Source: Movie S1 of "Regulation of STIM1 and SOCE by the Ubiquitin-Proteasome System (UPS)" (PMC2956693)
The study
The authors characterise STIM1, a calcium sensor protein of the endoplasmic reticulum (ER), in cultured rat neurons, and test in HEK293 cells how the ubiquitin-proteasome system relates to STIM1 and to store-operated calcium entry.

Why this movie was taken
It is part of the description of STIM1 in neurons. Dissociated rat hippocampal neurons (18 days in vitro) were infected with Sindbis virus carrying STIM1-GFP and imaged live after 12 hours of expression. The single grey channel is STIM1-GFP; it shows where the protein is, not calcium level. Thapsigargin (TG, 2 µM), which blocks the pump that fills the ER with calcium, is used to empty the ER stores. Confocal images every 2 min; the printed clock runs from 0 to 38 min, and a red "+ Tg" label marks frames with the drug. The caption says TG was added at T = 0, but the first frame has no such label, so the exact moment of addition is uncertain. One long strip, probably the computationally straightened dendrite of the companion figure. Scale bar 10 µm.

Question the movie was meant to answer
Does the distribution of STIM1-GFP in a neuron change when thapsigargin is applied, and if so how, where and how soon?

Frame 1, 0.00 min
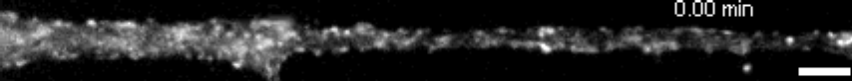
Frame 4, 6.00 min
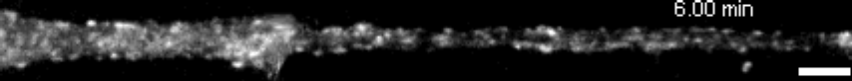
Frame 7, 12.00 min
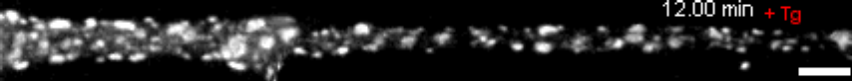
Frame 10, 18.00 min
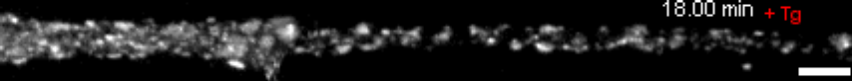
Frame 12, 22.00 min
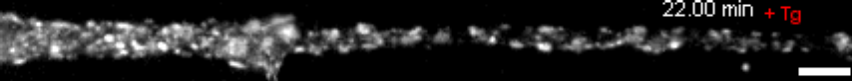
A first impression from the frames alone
Large puncta grow on sites already marked before the drug label. Frames: many marginal grains seen at 0-8 min, including the pair on opposite edges of the thin process and the cluster beside the branch, become the large clusters at 12-16 min. Inference: stable ER-plasma membrane contacts may exist at rest and capture STIM1, so the dendrite has a fixed map for store-operated entry. Overexpression could itself seed these sites.

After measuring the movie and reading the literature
Calcium-sensor clusters often sit on earlier grains
In one nerve-cell dendrite, 48 of 88 large clusters of a calcium-sensor protein seen after its stores were emptied lay on small grains present before the drug (about 15 expected by chance), but those grains did not brighten more than other places nearby.

STIM1 sits in the endoplasmic reticulum (ER) and clusters when ER calcium runs low. The first reader saw resting grains where large clusters later appeared, and suggested a fixed map of membrane contacts. This is one dendrite of one cell with no contact or ER marker, so the cause is untested and the claim goes no wider.

Seen: the places do coincide. Of 88 large clusters at 12-16 min, 48 lay within 0.6 µm of a grain averaged over the first four frames; sliding the pattern along the outline gave 15 on average and never more than 26. The first three frames alone gave 46. Fig S1 places thapsigargin between 8 and 12 min, so these are resting frames, and drift is below one pixel. The bias held on shaft edges (14 of 24, null 5), thin-process edges (24 of 35, null 6.6) and in the shaft interior (6 of 13, null 1.4). It was not shown at the branch: edge 3 of 6, interior 1 of 9. The thin-process pair and the low spot beside the branch were marked at rest; the big clusters inside the branch were only weakly so.

Not seen: preferential growth. Resting grains gained 19.8 grey levels, shifted positions 18.7, and resting contrast did not predict gain across the 88 sites. Clipping of bright clusters and regression to the mean weaken this test, but it does not support capture at grains. Nor is the map fixed: 40 of 88 clusters had no resting grain, 55 of 103 grains did not become clusters, and only 16 of 88 sites carried a grain in all five frames. Interior and edge sites behave alike. Correcting for local brightness lowers the map correlation from 0.65 to 0.47 at the finest scale.

Inferred: small pre-existing junctions that trap active STIM1 remain the likeliest single account (0.45), closely followed by local ER abundance (0.35); overexpression may add to either. The return of the earlier map after the 18-22 min dip (r 0.86) is not a clean test, because brightness and apparent width drop together in one frame.

The paper shows this strip and says puncta become larger clusters, without a site-by-site comparison in what I read; Figs 1, 2, 4, S1 and S3 add none. The nearest work shows a tether pre-marking the contacts STIM1 uses in cell lines; resting STIM1 puncta are also known. What is left is a modest count in one dendrite.

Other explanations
1. Local ER quantity: more ER in the z projection makes a spot bright before and after. For: no preferential gain at grains; same effect in the interior; the partial correlation falls to 0.47 at fine scale. Against: some correlation remains at every scale tried. Sub-micron ER patches cannot be separated without an ER marker. 0.35.
2. Overexpression seeds the resting grains. For: Sindbis expression for 12 h. Against: tagged STIM1 at the native locus has resting puncta in HeLa cells, and endogenous STIM1 looks punctate in fixed neurons. As a major contributor 0.3; it can coexist with junctions or rival 1.
3. Drug already acting in the resting frames. Against: frames 1-3 alone give 46 of 88, and Fig S1 places TG after 8 min. 0.03.
4. Chance or straightening artefact. Against: spacing- and depth-preserving null, maximum 26 of 88. 0.03.
5. Other lasting bright objects (spines, vesicles, surface STIM1). The paper reports surface STIM1-GFP puncta in dendrites (Fig 2B); untested here. 0.1.

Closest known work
Nearest, PMC5823543 (passages opened): the tether GRAMD2a pre-marks ER-plasma membrane contacts used by STIM1 after TG in cell lines. Same: sites exist before depletion. Differs: a tether marks them, STIM1 is described as diffuse at rest, no neurons.
PMC7958290 (opened): HeLa STIM1-EGFP puncta exist at rest (about 9-10 molecules) and become more numerous and about 138% as bright. Differs: no site-by-site tracing in the passages read, no neurons.
PMC5069484 (opened): cites trapping at pre-existing junctions as a model; sees new junctional regions on depletion in mast cells.
PMC3082561 (opened): TG raises YFP-STIM1/ORAI1 puncta over nine-fold in cortical neurons, dispersed at rest.
PMC6408583 (opened): STIM1 and E-syt1 mostly co-localise at rest and after depletion in HEK293.
PMC11668288 (opened): review; neuronal junctions occur in dendrites, fewer than on the soma.
PMC5902880 (search abstract only): subsurface cisterns in hippocampal somata and primary dendrites.
PMC2064335: tried, not in the open collection.
Left as new: only the site-by-site count in one dendrite.

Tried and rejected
A first outline mask stopped early in the thin process (zero widths); those p values were dropped and the mask rebuilt. Drift, repeated frames and drug already present do not explain the overlap. Broad geometry as sole cause is not supported. A margin-only effect was rejected. Preferential growth at resting grains was tested and not found. The 18-22 min dip was not taken as a clean disassembly: mean brightness falls 99 to 73 and apparent shaft width 43 to 36 px in one frame, which a focus or imaging change could give. Fig S1A could not be measured: its file is not in the sandbox.

